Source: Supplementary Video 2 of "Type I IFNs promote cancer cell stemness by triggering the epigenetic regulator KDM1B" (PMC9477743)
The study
The authors expose mouse and human cancer cell lines to type I interferon or to chemotherapy that causes immunogenic cell death, sort subsets by surface markers, and test their growth, drug response and dealings with immune cells.

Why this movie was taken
To film immune cells facing a sorted subset of AT3 mouse breast carcinoma cells (CD133+CD44+CD24low, which the authors call CD24L ICD–CSCs) in a microfluidic device. Unsorted parental AT3 cells are filmed in a companion movie. Splenocytes from C57Bl/6J mice (2 million) were loaded at the bottom right and AT3 cells (50,000) at the bottom left of the channels, both outside the view. The AT3 subset is nonadherent and mostly out of focus. Narrow horizontal channels cross the middle, between two open areas. The image is grey; coloured lines trail some cells, probably tracking-software paths, but the colour code is not given. One picture was taken every 2 min; the recording lasted 72 h, and the printed clock here runs from 8 h to 34 h. No scale bar.

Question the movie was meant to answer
How do the splenocytes move over time relative to the AT3 cells, and do the two cell types meet?

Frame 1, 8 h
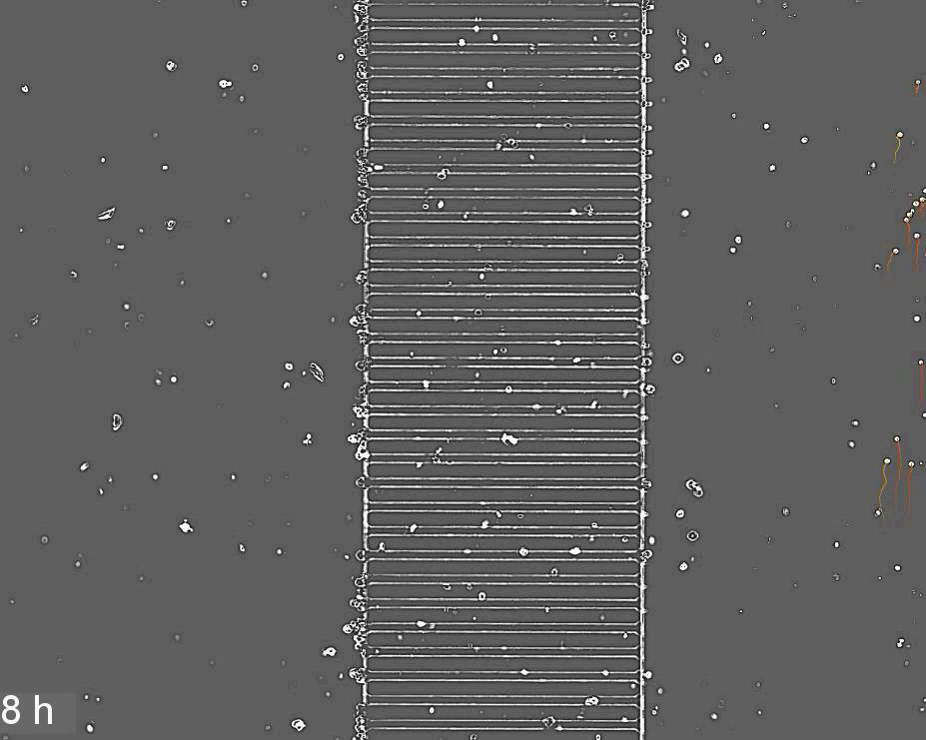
This is a two-compartment encounter assay. Splenocytes, a mix of mainly B and T lymphocytes with fewer myeloid and NK cells, were loaded on the right, and CD24L ICD–CSCs on the left, with narrow channels as the route between them. Leukocytes crawl by actin-driven shape change and can bias their path along gradients of chemokines or dying-cell signals such as ATP. Tumour cells releasing such attractants should draw immune cells through the channels to make contact; tumour cells that release little, or that suppress immunity, should not. The movie tests which applies to this subset.

At 8 h, the identifiable splenocytes are the few small tracked cells just entering along the far edge of the right compartment. Their path lines run from each cell toward the loading end, nearly parallel and along the compartment, so residual flow could explain them as well as migration. The other cells of the right compartment are scattered well ahead of this front. The authors' close-up of this area shows such bodies, larger or out of focus, in place hours before any splenocyte arrives, and presents them as the CD24L ICD–CSCs. Large ring-like cells sit near the channel mouths on both sides, so tumour cells are probably not confined to the left. Cells already sit within the channels, but without labels their identity is uncertain.

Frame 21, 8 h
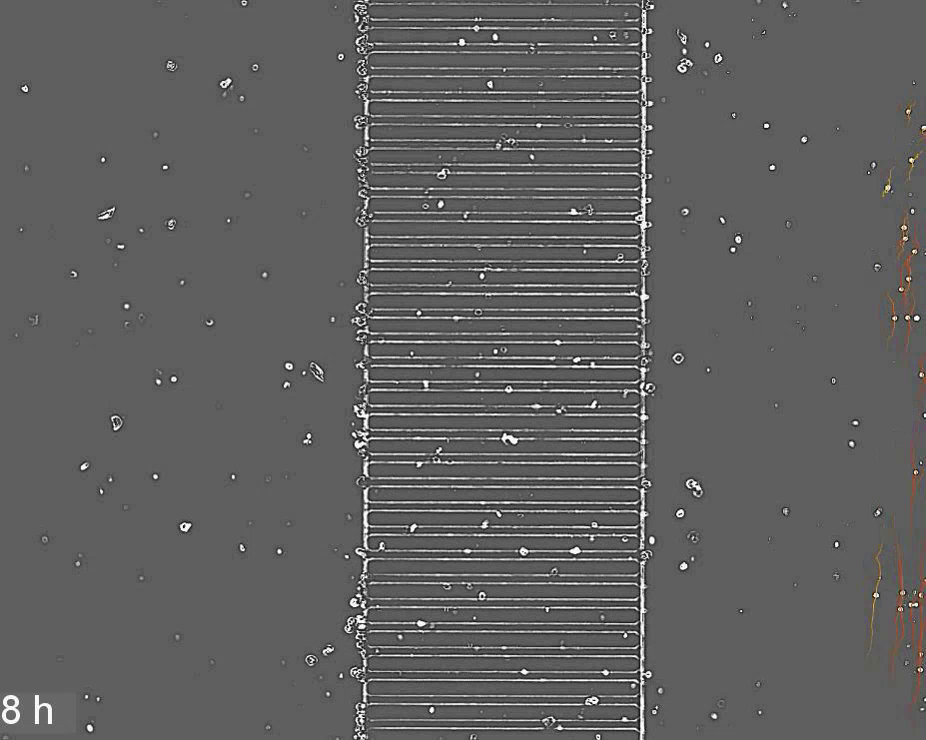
Splenocytes along the far edge of the right compartment are travelling together toward their own loading end, parallel to the row of channel mouths rather than into them. They advance along lines already drawn ahead of them, so the lines include future path.

Their progress is steady and nearly parallel, while most round cells beside their path and nearer the channels stay put. T and B cells searching on their own usually pause and turn, so weakly attached cells carried by slow residual flow is the likelier explanation; a shared gradient along the compartment remains possible. One small untracked cell also comes down the channel-facing half, on an oblique course away from the mouths, so the drift is not limited to the far edge. None of this is evidence of attraction to the tumour side.

Cells within the channels hardly move, so no crossing has begun. On the left, a larger ring-like cell, plausibly a nonadherent CD24L ICD–CSC, shifts along the compartment away from the loading end, perhaps also passively. The drifting splenocytes have not yet made an obvious contact with the larger stationary cells ahead of them.

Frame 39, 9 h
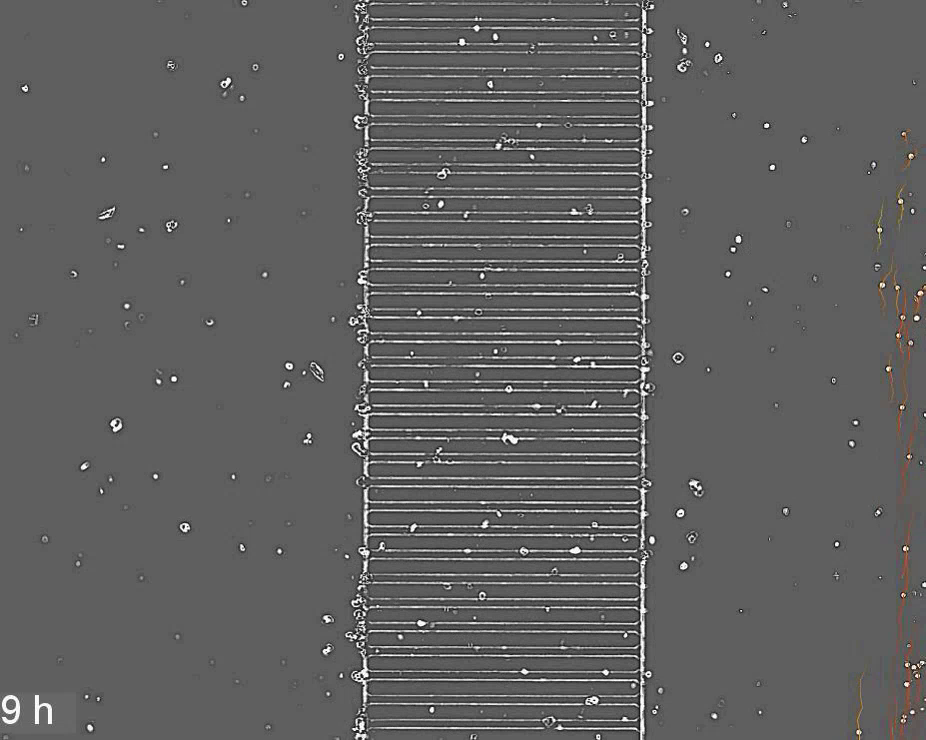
Splenocytes keep streaming along the outer margin of the right compartment toward their loading end, with no sign of recruitment to the channels. More cells follow the same route from further up, and their paths bend only slightly toward the channels, a small sideways shift beside the distance covered lengthwise. The pace is uneven: the innermost cell near the loading end travels roughly two to three times as far as the innermost one upstream. This fits simple uniform flow less well, so variable adhesion, a non-uniform flow or active crawling stays open.

The channel-facing half is not still either. Two small untracked cells, one behind the other, come down from upstream and slant away from the mouths, covering ground about four times faster than the typical tracked cell. Such a shared, fast course suggests unattached cells carried by a current, and it runs away from the tumour side. Their identity is open; detached tumour cells are possible too. The larger cells around them stay in place.

On the tumour side, larger cells shuffle at and beside the channel mouths without visibly entering. Another cell, plausibly a CD24L ICD–CSC, changes from an irregular outline to a compact, brighter one, perhaps rounding up before division or on detachment; neither outcome is visible. Cells inside the channels remain essentially fixed, so there is no crossing.

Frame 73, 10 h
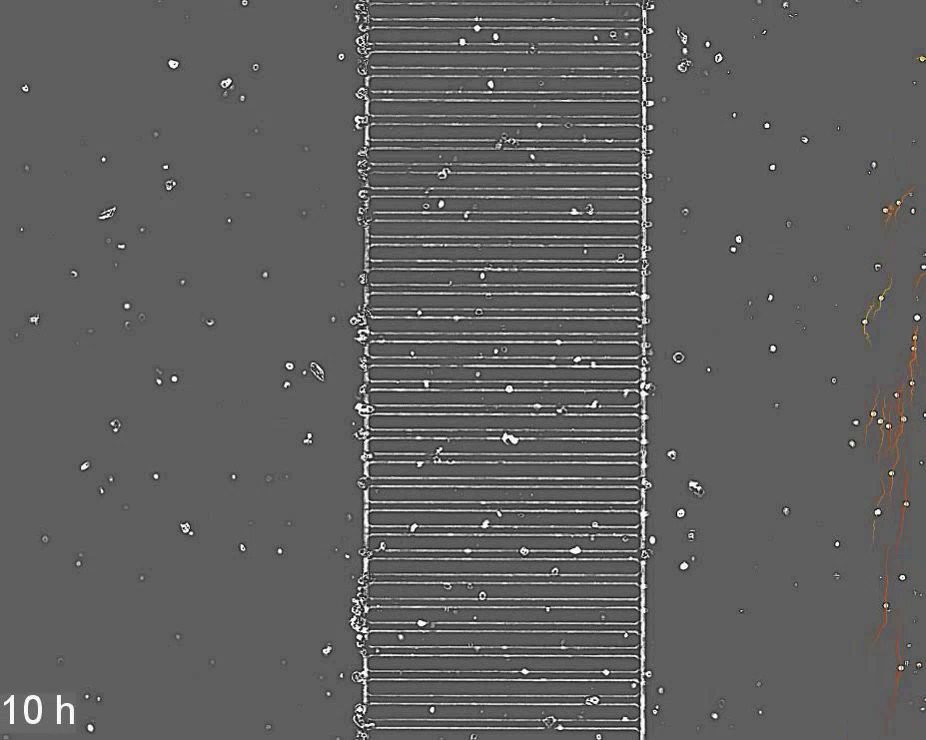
Splenocytes along the outer margin still travel toward their loading end, at speeds that depend on where they are. The upstream pair covers less than half the distance of the leading cells, with those between at intermediate speeds. This graded pattern could reflect a drag or a cue that strengthens toward the loading end, where the other splenocytes were placed. The paths lean a little toward the channels, too weakly to show attraction to the tumour side. In the channel-facing half, the two fast untracked cells slant away from the mouths on almost the same course and then come to rest one after the other, while their neighbours never move. Loose cells carried until they stick would do this more simply than two crawlers choosing one route.

Near 10 h a cell clearly bigger than the splenocytes appears just outside a splenocyte-side channel mouth within about ten minutes. No drifting splenocyte was anywhere near, so it is probably a tumour cell leaving the channel, detaching from the wall or coming into focus.

Among the probable CD24L ICD–CSCs on the left, one joins the cluster at the mouths and another moves away from the loading end, then halts. The compact, bright cell turns faint and irregular without visible daughters, weakening the earlier division suggestion; focus could contribute. No splenocyte has reached a channel.

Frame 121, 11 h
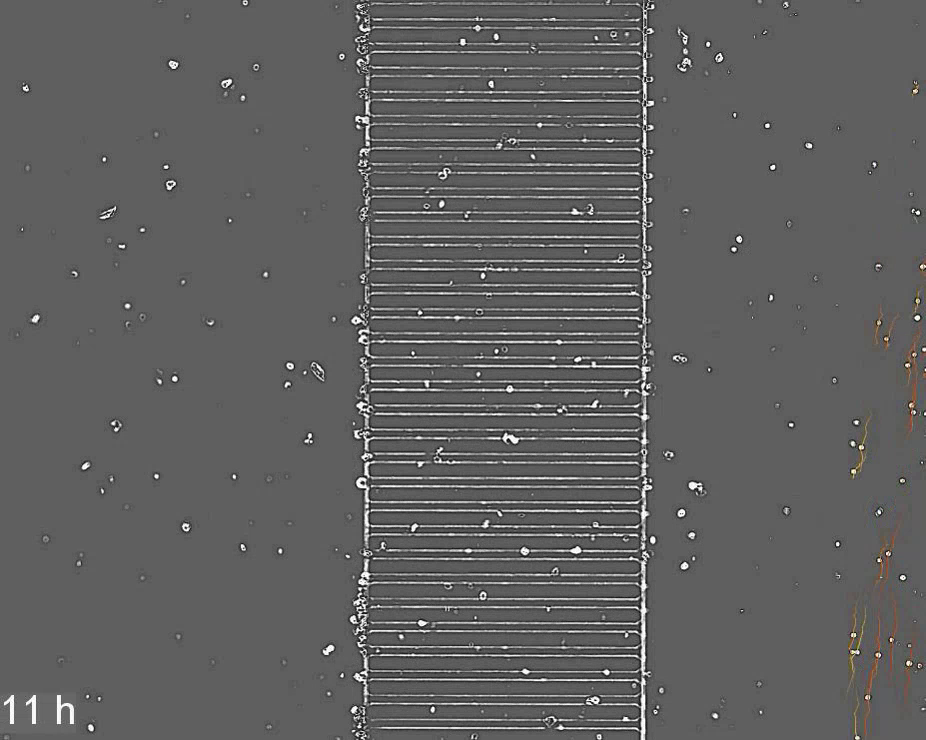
Splenocytes keep travelling toward their loading end, and some meet larger cells on the way. At about 11 h one slides over a larger stationary cell in the outer part of the compartment, which was in place before the splenocytes came, and leaves within about 25 minutes. The authors' close-up of this area presents such encounters as splenocyte contacts with the CD24L ICD–CSCs. If that identity is right, this contact is brief and leaves the larger cell unchanged.

One of the untracked cells resting midway between margin and channels holds still for much of the interval, then goes toward the loading end, angling slightly away from the channels and soon outpacing the tracked pair beyond it. Such a sudden release suggests loss of adhesion into slow flow; a switch to active motility is possible but would still be directed away from the tumour side. Three marginal cells draw almost together as they advance, perhaps through converging paths or homotypic contact. The slower pair slips closely past two stationary cells without either group altering course.

Near the channels, a larger ring-like cell becomes irregular and two-lobed, and stays so. No other cell approaches it beforehand, so blebbing, early death or an attempted division is likelier than an arriving partner. Cells in the channels and the left compartment show little net movement, with no crossing.

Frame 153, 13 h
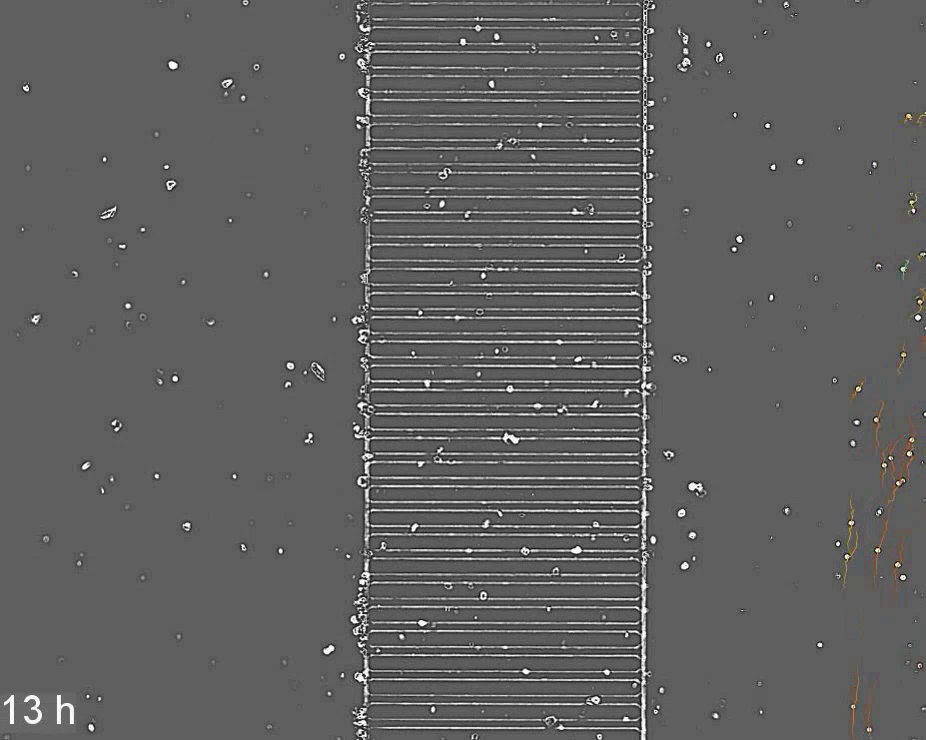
Splenocytes still drift toward their loading end, but now in a clear stop-and-go fashion that depends on each cell's own attachment or motility. In the slow tracked pair, the leader halts for roughly half an hour, its partner passes almost touching it, and then the halted cell resumes; the encounter forms no lasting contact.

The untracked cell midway between margin and channels, held earlier, now covers nearly three times the pair's distance, slipping between two fixed cells. Attachment therefore matters as well as position along the compartment. Its path bends away from the channels while marginal paths lean toward them, so the routes converge. Weakly adhering cells carried by flow narrowing toward the loading port would explain this; attraction toward other splenocytes is possible but less needed.

The tracked splenocytes remain in the outer quarter of the visible compartment. The larger cells near the splenocyte-side mouths, cells inside the channels and the probable CD24L ICD–CSCs on the left barely move. The two-lobed cell persists unresolved, and there is no recruitment into the channels and no crossing.

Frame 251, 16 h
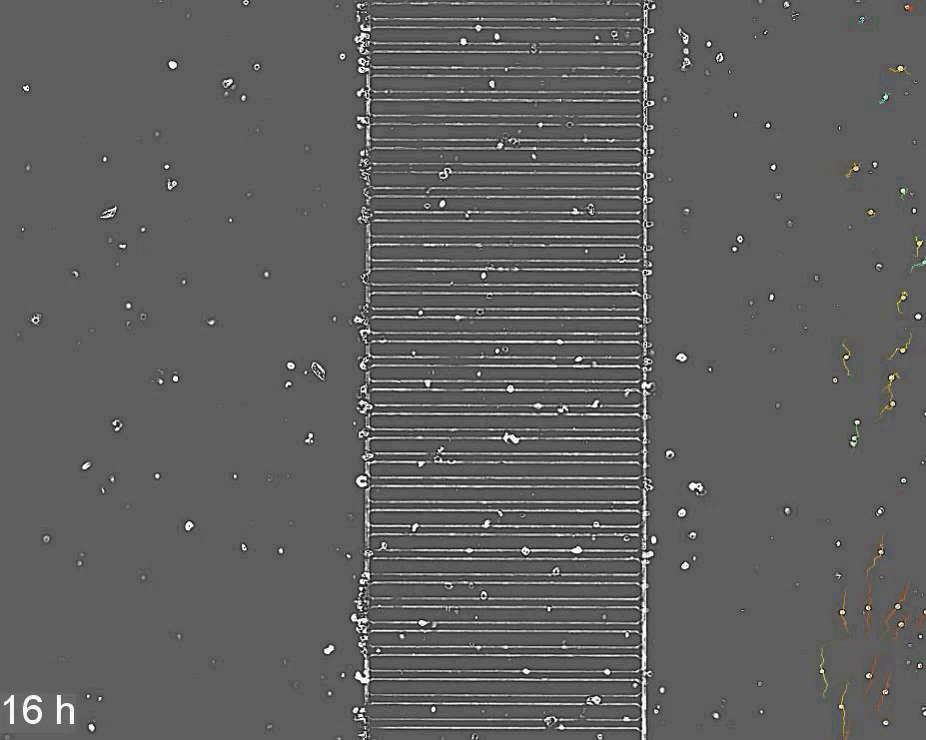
Splenocytes are still carried, or still crawl, toward their loading end, and the group that led at 13 h leaves the view there. Their lengthwise pace rises about fivefold from the most upstream to the most downstream quarter of the view, while their inward drift is slow and nearly the same everywhere. A current that gathers speed toward the loading port would do this; a cue concentrated there could as well. Upstream cells therefore look as if they turn inward and downstream cells as if they run lengthwise, although only the lengthwise part differs. One followed throughout speeds up by roughly half as it nears the loading end, slipping past stationary cells and sidestepping around another.

Contacts with larger stationary cells stay short. At about 14 h a splenocyte climbs over one in the outer part of the compartment, a plausible CD24L ICD–CSC, and moves on within about 20 minutes. A slower splenocyte ends almost touching two stationary cells.

Near the channels, the irregular, two-lobed cell becomes one compact body, arguing against completed division. At about 14 h a bright body appears at a splenocyte-side mouth beside the cell already there; emergence, division or refocusing could explain it. Probable CD24L ICD–CSCs barely move and no splenocyte crosses.

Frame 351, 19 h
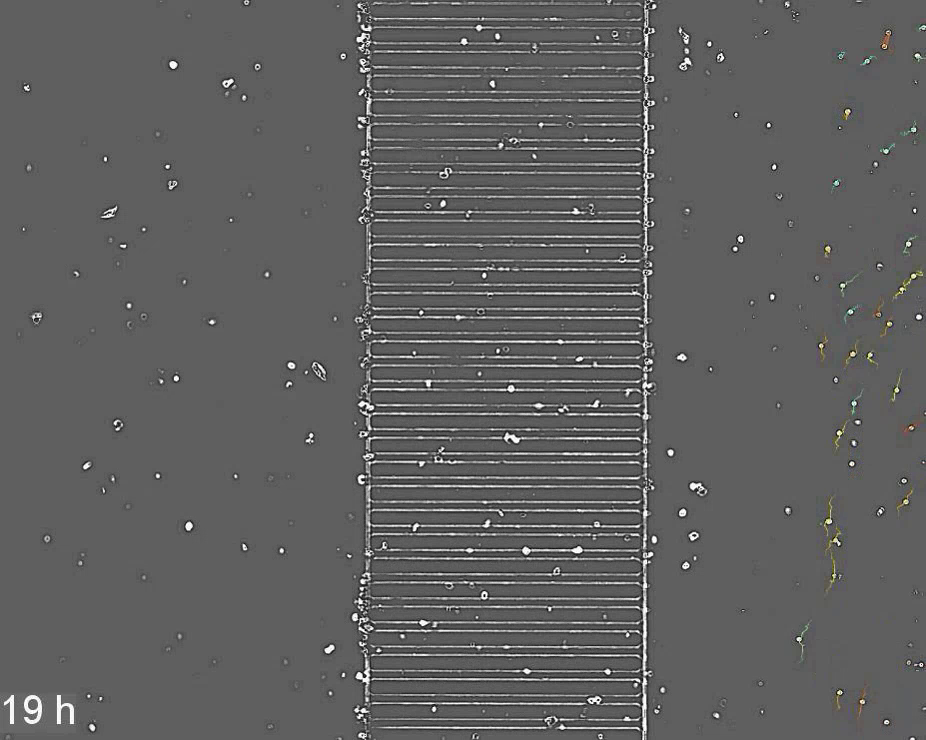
Splenocytes now move along a broader band set further inward, but still toward their loading end and not into the channels. The earlier leading group has largely left, and newcomers enter obliquely from the outer margin before turning lengthwise. The innermost one followed throughout shifts toward the channels by about a quarter of its lengthwise advance, yet ends more than half the visible compartment's width from the mouths.

Several follow nearly the same line past three fixed cells, and two run side by side for well over an hour before separating, so even longer company does not hold. Such shared routing probably reflects flow; weak chemotaxis could add the inward lean.

The immobile cells nearest the channels are no test of attraction. They were there before the splenocytes, many are larger, and they are plausibly CD24L ICD–CSCs; no splenocyte has yet come close enough to the mouths to show how it responds there. Poor survival of unstimulated splenocytes in culture could also limit their response.

At one splenocyte-side mouth, only one of two earlier bodies remains visible; its partner's fate is unresolved. Probable CD24L ICD–CSCs on the left and channel cells barely move, with no crossing.

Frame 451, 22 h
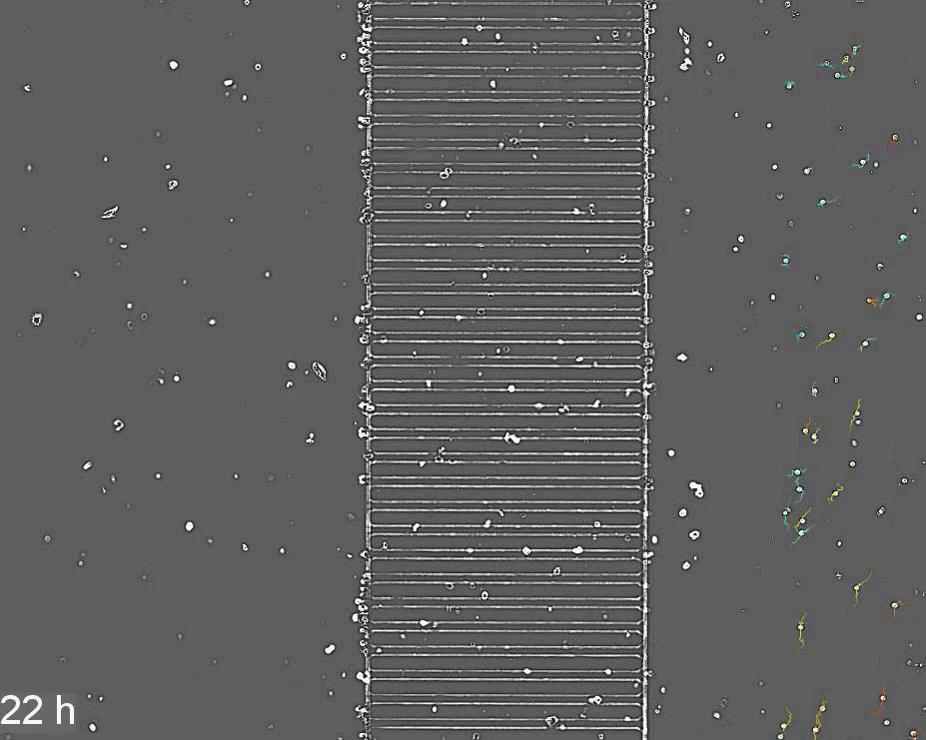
Splenocytes now look as if they drift more obliquely, though still not into the channels. Their inward pace has not risen; the lengthwise drift has weakened, most of all upstream. There, several move inward by about two-thirds of their lengthwise advance and one goes further inward than lengthwise, so the quarter-ratio I gave at 19 h does not describe the whole field. Farther down, cells run lengthwise about six times faster than the most upstream ones, and the innermost remain about half the visible compartment's width from the mouths. An inward pace that is alike everywhere could come from slow spreading out of the crowded margin, a sideways flow or a weak tumour-side cue.

Splenocytes also meet one another. Upstream, half a dozen arrive in the same small area and wander back and forth, two of them almost touching for nearly two hours. Midway along, another two stay close for about an hour. Later, several bunch beside a long-stationary cell, one apparently reaching it. Shared routes could cause this without specific adhesion.

Probable CD24L ICD–CSCs on the left and most channel cells barely move, and no splenocyte crosses.

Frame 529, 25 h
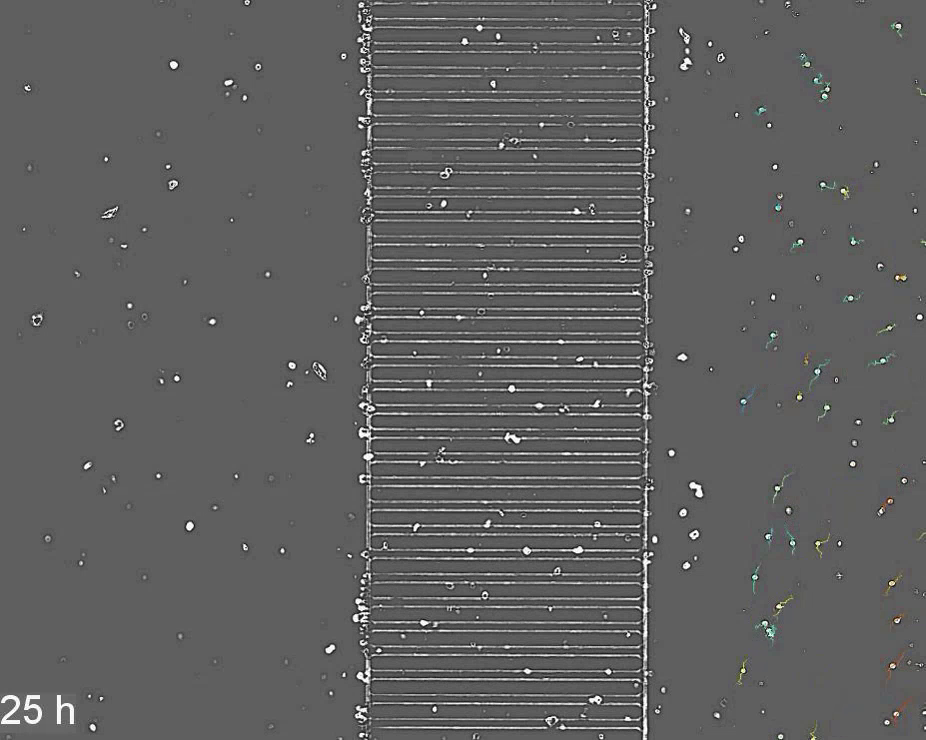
Splenocytes keep drifting obliquely, so their route now passes closer to the channels, though no cell turns into one. The innermost are about a third of the visible compartment's width from the mouths, down from half at 22 h. One moves inward almost as far as lengthwise, while another farther along moves mainly toward its loading end. The inward pace is much as before, with no acceleration as the cells come closer to the tumour side, as a steepening attractant gradient should give. Slow spreading or a shifting flow would suffice.

Splenocytes are also keeping company longer. The loose upstream group stays together throughout, its members changing partners as it creeps inward with almost no lengthwise drift, and two downstream cells stay almost touching for over an hour before parting near a fixed cell. Around 25 h, about three others converge and remain bunched for roughly half an hour. Weak homotypic adhesion is plausible, but shared flow lines could suffice.

One probable tumour cell at a left mouth looks brighter and more compact, perhaps from rounding or refocusing. Most others and the channel cells stay put, and no splenocyte crosses.

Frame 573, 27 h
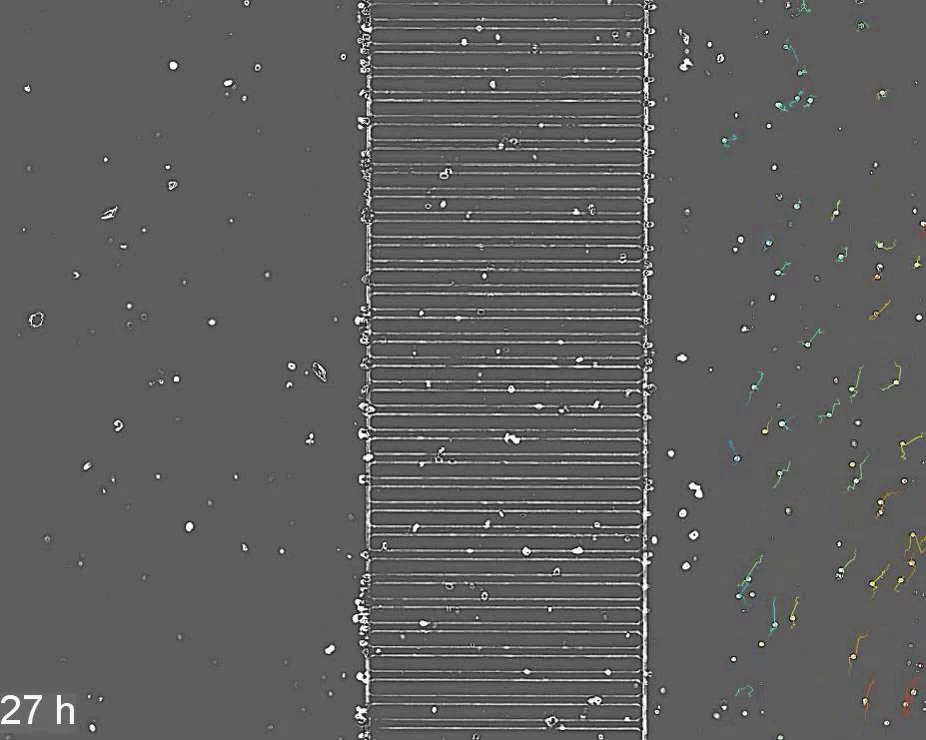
Splenocytes keep their slow inward and lengthwise drift. Just before 27 h every moving cell jumps at once, by about three of its usual steps and along its own previous course. The companion recording jumps at the same moment, so a short break in the recording explains this better than a pulse of flow or a shared burst of motility; before and after it the pace is unchanged.

Stop-and-go behaviour persists: one inner splenocyte stalls, and after the break is found further along and slightly further from the channels. Upstream, another moves inward at least as far as lengthwise, reaching about a quarter of the visible compartment's width from the mouths.

The earlier bunch loosens while its members travel on as neighbours, and three others advance almost abreast, favouring shared flow over firm homotypic adhesion.

One probable CD24L ICD–CSC shows as a larger, scalloped ring right after the break. Refocusing at the restart could produce that, as could spreading or swelling. Channel cells stay put, and no splenocyte enters a channel.

